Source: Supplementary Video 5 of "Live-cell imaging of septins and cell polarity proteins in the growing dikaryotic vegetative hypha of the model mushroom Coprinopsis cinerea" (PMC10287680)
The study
The authors tag septins (GTP-binding proteins that assemble into filaments, often at the cell cortex), cell polarity proteins, F-actin and nuclear markers with fluorescent proteins, and film them in living dikaryotic vegetative hyphae of this mushroom.

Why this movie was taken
To follow one marked pool of a septin over time. The apical cell of a dikaryon (Dik#101) expresses the septin CcCdc3 fused to photoactivatable GFP (green, which becomes brighter after violet light). The native protein is also present. The hyphal tip was photoactivated at 1:00 on the movie's time scale (presumably min:s) with a 408 nm laser at 100% power for 1 s. Nikon AX R microscope with a lens heater; single panel; one image every 5 s for 12.6 min, shown at 7 frames/s. Scale bar 10 µm. The file opens with a text card.

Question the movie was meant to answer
After photoactivation at the hyphal tip, where is the CcCdc3 signal, and how do its position and intensity behave over time?

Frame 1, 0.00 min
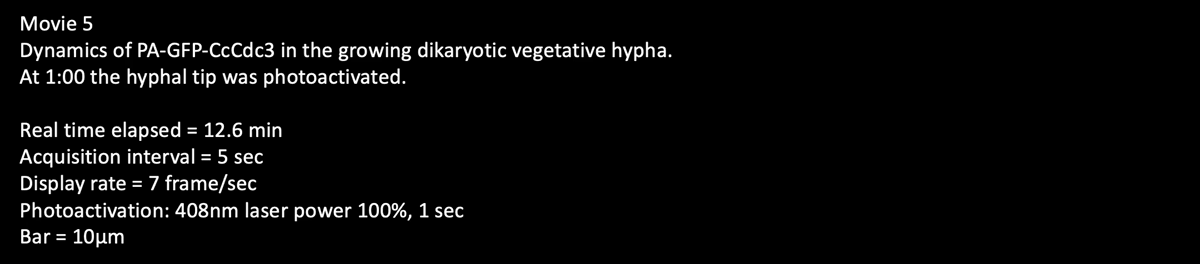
The apical cell of a *Coprinopsis cinerea* dikaryon carries two parental nuclei and extends only at its tip, where secretory vesicles delivered along the cytoskeleton add membrane and wall material. Septins such as CcCdc3 are GTP-binding proteins; in other fungi they join into hetero-oligomeric rods that polymerise on the inner face of the plasma membrane, and in germ tubes of Neurospora the Cdc3 septin forms a cap at the very apex while other septins form a collar just behind it (PMC3653863). A septin assembly near a growing tip faces a problem: the apex keeps moving forward, so the assembly must either be left behind on the maturing lateral cortex or keep up by disassembling and reassembling, by being carried along, or by recruiting new subunits.

PA-GFP-CcCdc3, expressed alongside the native septin, can separate these options. A 1-s violet pulse at the tip will brighten only the molecules present there at that moment, so later signal above the unconverted baseline traces that cohort rather than newly made protein. Loss of signal could mean dispersal into the cytoplasm, dilution or bleaching, so position will be more telling than brightness alone.

The hypha is not yet visible: this opening card gives only the protocol, so the state of its growth and septins cannot be judged.

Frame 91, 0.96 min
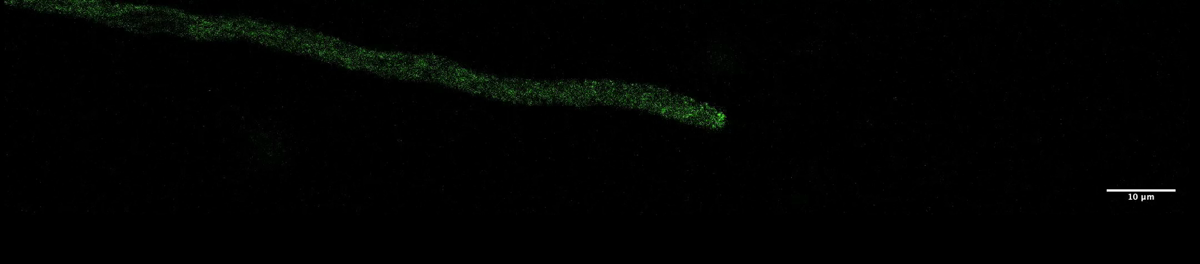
The apical cell already has a weak glow along its length, with a slightly brighter patch at the extreme apex. This is the baseline before the violet pulse, because no strongly lit tip stands out. The glow probably combines the low fluorescence of unconverted PA-GFP-CcCdc3, a few spontaneously converted molecules and autofluorescence.

If the septin contributes most of it, CcCdc3 is spread along at least 90 µm of hypha, in the cytoplasm, on the lateral cortex, or both; this noisy view cannot tell them apart. In other dikaryons of this study mCherry-CcCdc3 marks both the apex and the side cortex, so a cytoplasmic pool should not be assumed to be the whole of it.

The darker, elongated gap, roughly 80 µm behind the tip and about 9 µm long, excludes the signal. It is probably one or both nuclei: in the authors' film of EGFP-CcCdc11b they identify such large dark areas in the septin signal as nuclei, and two lie in tandem in the apical cell. A vacuole remains possible. With only one view of the hypha so far, growth cannot yet be judged.

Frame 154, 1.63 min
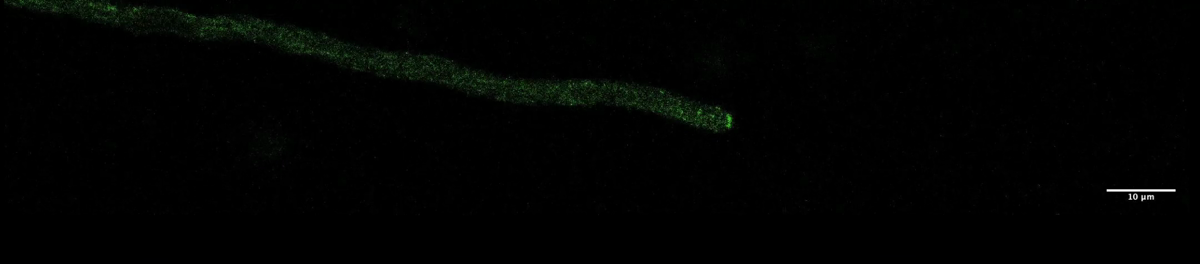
The apical cell is growing: its tip advances about 1 µm once the hypha starts to move, and the apical signal advances with it. It also gathers from a loose patch into a narrow band across the very front, fluctuating on the way. If this is CcCdc3, septin sits at or just beneath the apical cortex and keeps pace with growth, probably through continual recruitment or reassembly, but nothing yet separates these from transport of the same molecules.

No step increase in tip brightness marks the violet pulse. The hypha shows the same speckle until about 1.18 min, as if one image were held after the opening card, so the labels probably run ahead of the experimental clock and activation is still to come. The cytoplasmic glow behind the tip weakens, perhaps through bleaching or a focus shift, which makes the apical band stand out more.

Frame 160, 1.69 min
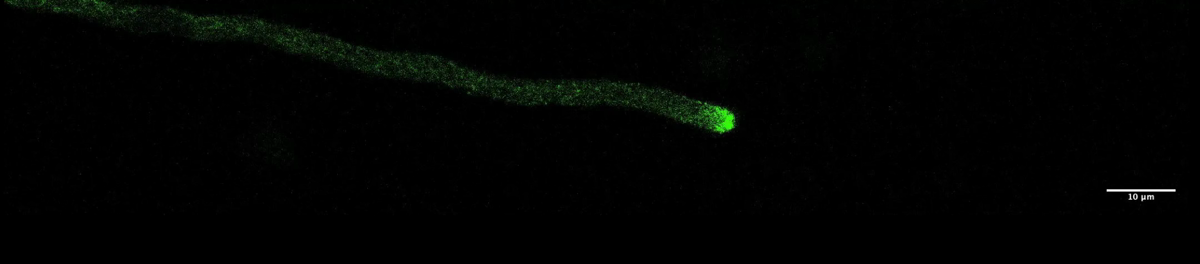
The violet pulse has now converted PA-GFP-CcCdc3 at the tip, creating the cohort to follow. In a single step the signal jumps from a faint front band to a strong glow filling the apical dome, while the shaft stays near baseline. Such an abrupt, local rise is conversion of molecules already present, not septin recruitment. It also confirms that tagged CcCdc3 lies behind the front band as well as in it, supporting a cytoplasmic pool at the tip.

The glow is strongest in the front 1–2 µm and fades over about 5 µm. That slope could reflect the edge of the illuminated spot, early diffusion of soluble septin rearward, or denser CcCdc3 at the apex; one moment cannot separate them, and near-saturation hides the cortical band.

Activation was indeed still to come. The labels run about 40 s ahead here, and distinct images follow more closely than 5 s on them, so rates from the labels are unsafe.

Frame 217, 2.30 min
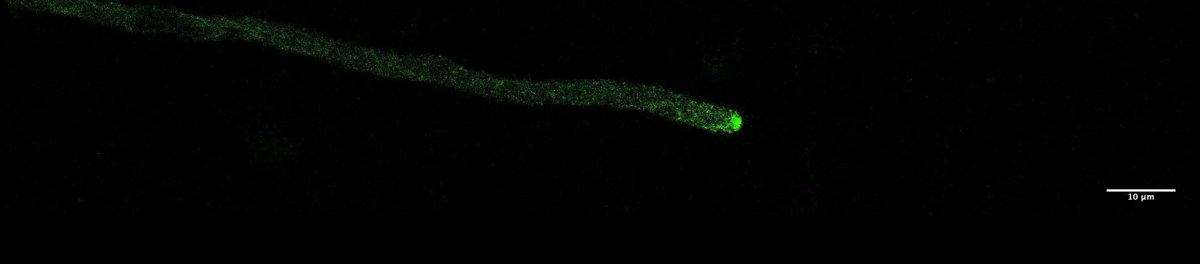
The activated CcCdc3 cohort is separating into two pools. One leaves the dome: its broad glow fades along the flanks as extra signal builds up 8–15 µm behind the tip, most simply explained by soluble septin diffusing rearward and diluting. After allowing for dimming of the far shaft, the total added signal in the front 25 µm falls by only about 15% while the front 3 µm loses about a third, so most of this early change is movement of molecules, not bleaching. The other pool stays as a compact cap at the apex, its brightness halving about 2.5 µm behind the tip.

The cap remains at the front while the tip advances about 1 µm. Since it is much brighter than the pre-pulse band, activated molecules probably make up most of it, so at least some of the cohort is not left on the maturing side wall. Anchoring to apical cortex or vesicle-rich material, or repeated release and recapture, could keep it there. The advance is still less than the cap's depth, so this is an early test. Because the brightest signal just after the pulse was clipped, the two-thirds remaining in the front 3 µm is an upper estimate.

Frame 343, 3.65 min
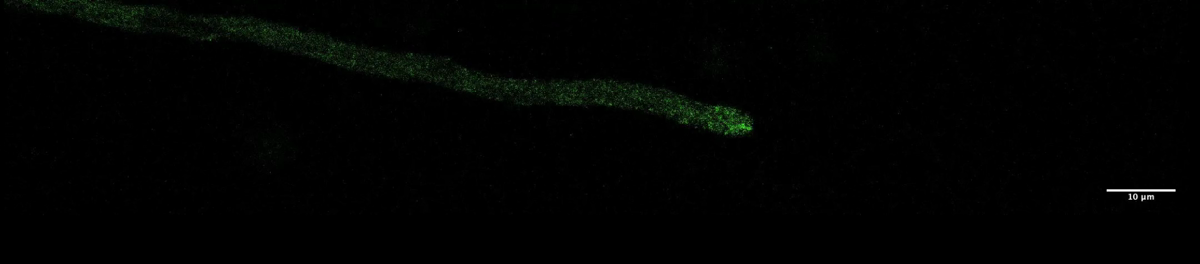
The apical cap is releasing its activated CcCdc3. The cap stays compact at first, then loosens and weakens over successive images until, by the end, only a small, flickering patch at the front stands out from the speckled cytoplasm. The added signal in the front 3 µm drops to about a fifth of its starting level, while the far shaft dims by only a tenth, so uniform bleaching alone is unlikely. Activated molecules are probably leaving for the cytoplasm and being replaced by dark tagged or native septin, although focus drift at the tip could add to the fading. A dimmer cap therefore need not mean a smaller septin assembly.

The tip advances a further 1.3 µm or so, taking its total since the pulse to about 2.5 µm, the depth of the original cap. No bright collar remains on the side wall, and what enrichment persists is still apical. This argues against leaving a stable cortical assembly behind, and weakens the case for lasting anchorage of the same molecules. It favours a cap that moves with the tip while exchanging subunits, though repeated local recapture could slow the loss.

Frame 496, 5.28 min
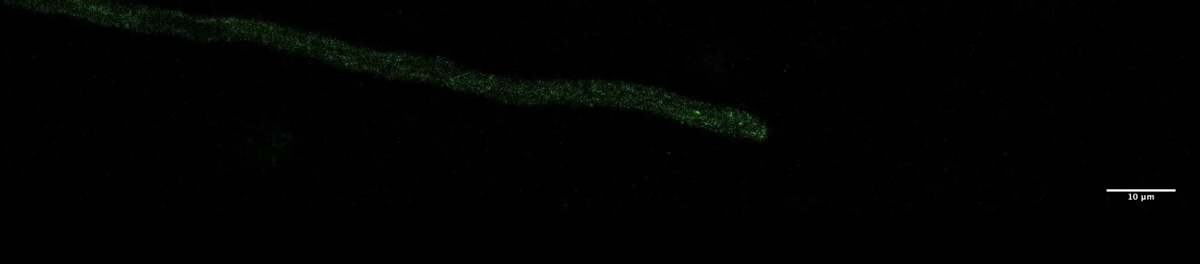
A compact packet of signal is moving rearward from the tip region while the cap loses the last of its activated CcCdc3. A bright punctum becomes distinct about 6 µm behind the tip at roughly 4.35 min, holds its place until about 4.75 min, then travels some 3.5 µm back along the hypha and comes to rest by about 5.2 min, ending nearly 11 µm behind the tip. Growth of the tip away from a fixed spot explains only part of that distance, so the punctum itself moves.

Its timing and place suggest activated septin: no equally bright particle is seen before the pulse or in the far shaft. It could be a septin oligomer cluster or septin on a membrane carrier; in the smut *Ustilago maydis*, Cdc3 travels on shuttling endosomes (PMC4466420). An unrelated autofluorescent granule is less likely but not excluded. It is a tiny fraction of the cohort.

The hypha keeps growing, by about 2 µm, so growth since the pulse is now about twice the original cap's depth. The enrichment still at the front shifts between one or two small clusters, a thin rim and a diffuse patch within the front 1–2 µm, again leaving no collar on the side wall. Dark septin probably still fills a moving apical assembly, but this label cannot show that. The shaft dims too, so an exchange rate cannot be read from the decay.

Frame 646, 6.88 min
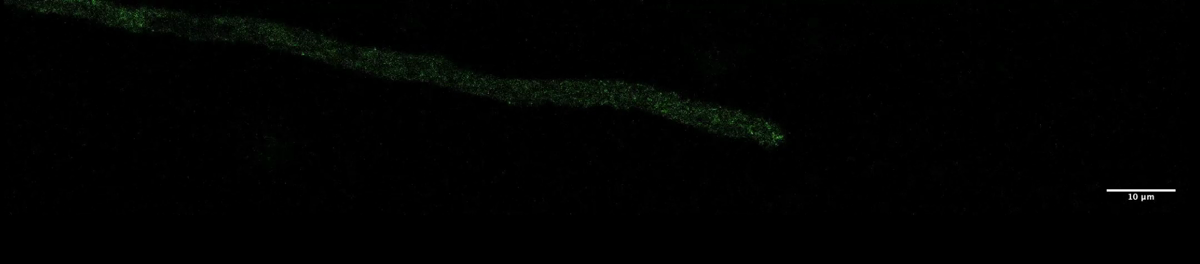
The bright punctum resumes its rearward journey while the tip grows the other way. It rests until about 5.5 min, then moves another 3 µm or so back along the hypha and is lost after about 6.1 min, some 15 µm behind the tip. Together with its earlier run it has covered nearly 7 µm against the direction of growth, in moves and pauses over about three dozen images. That is directed, interrupted movement rather than a spot left behind by growth, and diffusion of so compact a bright body so consistently one way is unlikely. Transport on a carrier, or attachment to a rearward-flowing structure, could do this; the movie does not show which. It may carry activated septin away from the tip, though its identity remains a guess.

The apical cell extends by about 2 µm, and CcCdc3 signal stays weakly enriched at the new front. The earlier decline has largely levelled off: the enrichment flickers between a compact cluster, a diffuse patch and a thin rim, but a small apical cluster is still there at the end. Relative to the shaft, the apex is now no brighter than its faint pre-pulse band, so little of the added signal remains there. It probably holds a mix of leftover or recaptured activated septin and baseline fluorescence, which this label cannot separate. This persistence through continued growth, with no collar left on the side wall, supports an assembly renewed at the moving front.

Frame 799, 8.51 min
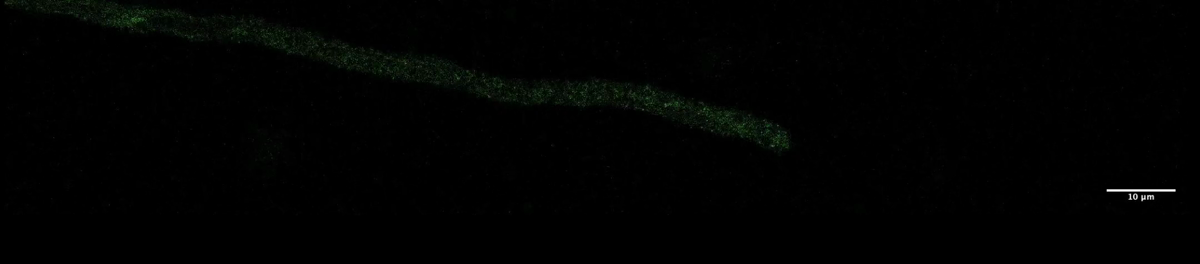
The apical cell is still extending, by about 1.4 µm, but the apical CcCdc3 enrichment is now barely above the cytoplasmic speckle. It appears as a loose patch, weakens, tightens again into a small cluster at the front, then nearly disappears in the last two views. When it can be seen, it lies within the front 1–2 µm, and no collar marks the side wall. Growth therefore continues with little activated septin at the tip, as expected if dark or native CcCdc3 now fills most of the assembly, although this label would look the same if the assembly had shrunk. The advance is smaller than before; the dim tip edge makes a real slowdown uncertain.

A bright cluster about 15 µm behind the tip, against one flank, holds its position for roughly half a minute on the labels and then fades. It sits within about 1 µm of where the rearward-moving punctum was last seen and toward the same flank, so it may be that particle, now parked at or near the side cortex after passing out of view. The gap between the two sightings leaves this unproven. It is not being carried with the tip.

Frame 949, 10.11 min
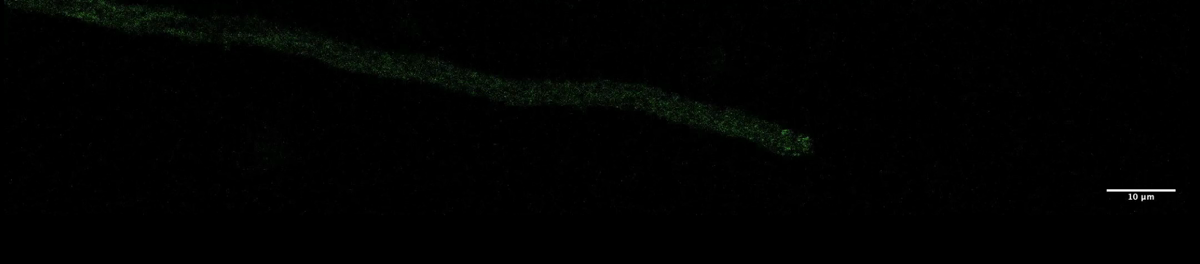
The apical cell keeps growing, by almost 3 µm and so faster than in the previous interval, and CcCdc3 enrichment reappears at the new front after nearly vanishing. It gathers into a small cluster toward one side of the apex, blurs into the cytoplasmic speckle, then tightens into a thin front rim. The tip is now well ahead of where the cohort was activated, so this return at the newest apex fits recapture of leftover activated molecules from the cytoplasm, alongside septin that fluoresces weakly without the pulse. The dome drifting back into focus could also brighten it, so the fading and return need not mean that the assembly broke down and rebuilt.

At the end the pattern loosens: one patch stays at the front, while another lies about 4 µm back near one flank. In a single view, it cannot be called a septin structure left behind, and no continuous collar forms.

The faster extension suggests that growth varies in rate, although a sharper tip edge could exaggerate the difference.

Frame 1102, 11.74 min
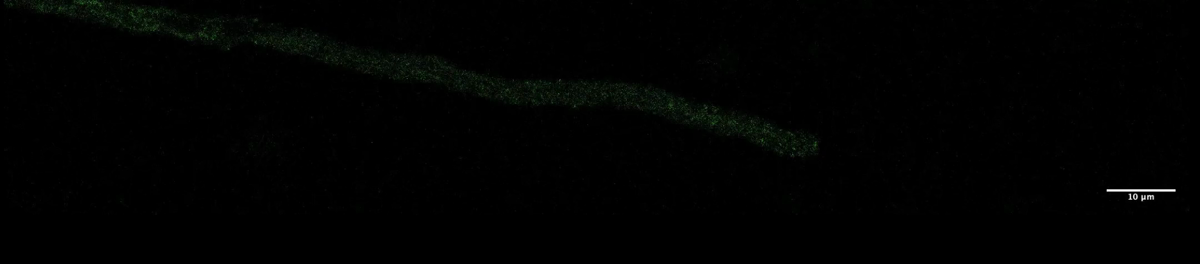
The CcCdc3 signal at the apex sinks back into the cytoplasmic speckle while the hypha extends only about 1 µm, mostly in the first half of the interval. The patch about 4 µm behind the tip is gone by the next view, so it was transient and does not show septin left on the side wall. Enrichment lingers briefly as a small cluster at the front, then no distinct cap, rim or collar can be made out.

By now the activated cohort has probably been diluted through the cytoplasm and partly bleached, with dark tagged or native CcCdc3 occupying whatever assembly remains. Disassembly or the dome drifting out of focus would look similar, especially as the shaft also dims.

The hypha nearly stops advancing in the second half, so growth probably pauses or slows. However, both intervals of small advance coincide with a faint apex, so poor visibility of the tip edge remains an alternative, and no link between septin level and growth speed can be drawn.

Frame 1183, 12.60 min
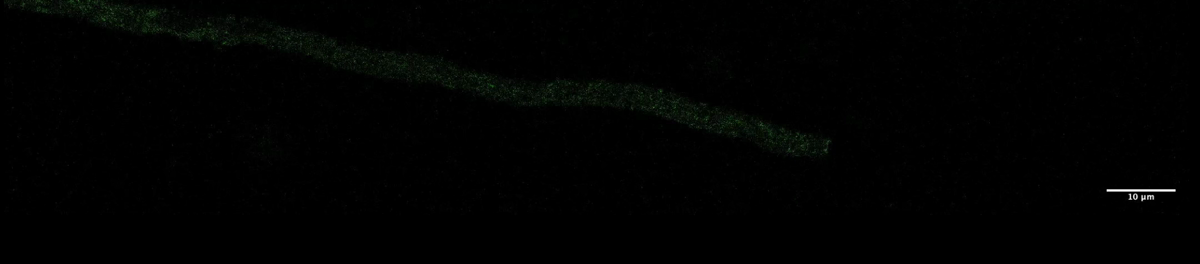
The apical cell resumes extension, by about 1.7 µm in fairly even steps, while its apex stays faint. On the labels this is faster than its average pace, so the near-pause before it was brief and growth does not depend on how much activated CcCdc3 is visible at the tip.

At the front, a thin rim appears, merges with the speckle and faintly returns at the end. This is barely above noise; if real, it probably combines recaptured activated septin with baseline fluorescence. A looser patch about 6 µm behind the tip falls farther behind as the tip grows and fades without forming a collar.

Over the whole movie, the activated cohort starts as an apical cap, moves forward with the tip and fades mainly within the first few minutes, leaving weak, intermittent enrichment at the front. A small bright packet also travels rearward from the tip region during the fading. This best fits a moving septin assembly that exchanges subunits with the cytoplasm, with perhaps a minor share leaving in particles. Bleaching, focus drift and true shrinkage could contribute, and carriage of some molecules with the tip is not excluded.

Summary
The dikaryon's apical cell grows at its tip while CcCdc3 is concentrated at the apex and also spread dimly along the shaft, assuming tagged septin contributes most of that weak glow. Before activation the apical signal is a faint band that advances with the tip. At label 1.69 min (about 1:00 experimentally) the violet pulse converts PA-GFP-CcCdc3 in the dome, with a front-weighted glow fading over about 5 µm. By 2.30 min the diffuse part has spread 8–15 µm rearward, leaving a cap that halves in brightness about 2.5 µm behind the tip. This cap moves with the tip and fades mostly by 3.65–5.28 min. As it fades, a bright punctum appears about 6 µm behind the tip and moves rearward, against growth, until about 6.1 min. Weak, flickering enrichment follows at successive new fronts, is barely detectable at 8.51 min, returns by 10.11 min and is near noise at the end. The tip advances about 14 µm after activation without leaving a visible collar. A moving apical assembly exchanging subunits with the cytoplasm is the best interpretation, though the exchange itself is not directly seen.

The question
The movie answers this partly. Position is fairly clear: activated CcCdc3 fills the dome at 1.69 min, is retained as an apical cap at 2.30 min, and what enrichment remains stays within the front few micrometres while growth reaches about twice the cap's depth (5.28 min). No lasting lateral band forms. Intensity falls steeply: added signal in the front 3 µm halves about 25 images after the pulse and is near a fifth by 40–55 images, then enrichment remains weak and intermittent (8.51 and 12.60 min).

Redistribution explains much of the early loss: by about 2.3–2.5 min roughly 85% of the added signal is still within 25 µm of the tip, but less of it is in the cap. Later fading is less clear; subunit exchange and dilution fit best, but bleaching, focus drift and assembly shrinkage remain possible. The clock is uncertain: 248 image steps at the stated 5 s would last about 21 min, not 12.6. The halving time is therefore only bounded, at about 1.3–2 min, and saturation just after the pulse makes even this approximate. Late apical signal cannot be assigned solely to the activated cohort.

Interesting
1. The punctum travels nearly 7 µm back along the hypha between about 4.4 and 6.1 min, in moves and pauses, and a cluster near its last position stays put around 7.1–7.7 min. Nothing as bright appears before the pulse or in the far shaft, so activated septin is plausible, on a carrier or in an oligomer cluster. I am confident of the movement, less so of the identity. Untagged controls, a second tagged septin and endosome and actin markers could settle it.

2. Growth continues while activated CcCdc3 becomes scarce, averaging about 0.7 µm/min if images are 5 s apart or 1.1–1.3 µm/min if the run lasted 12.6 min. Dark and native septin probably maintain the assembly. Growth and marked signal clearly separate, but this does not show that septin is dispensable. Repeated tip activation would test replenishment, and acute septin depletion would test function.

3. The apical enrichment changes between cluster, rim and diffuse patch, and returns after nearly vanishing. Septin assembly may fluctuate during growth, but confidence is low because noise and focus could do this. Fast z-stacks of constitutively fluorescent CcCdc3 with a membrane marker would test it.

4. The dark gap far behind the tip shifts forward by several micrometres and appears as two adjoining ovals late in the movie. It is probably the two nuclei following the growing tip; a nuclear marker would tell them from vacuoles.

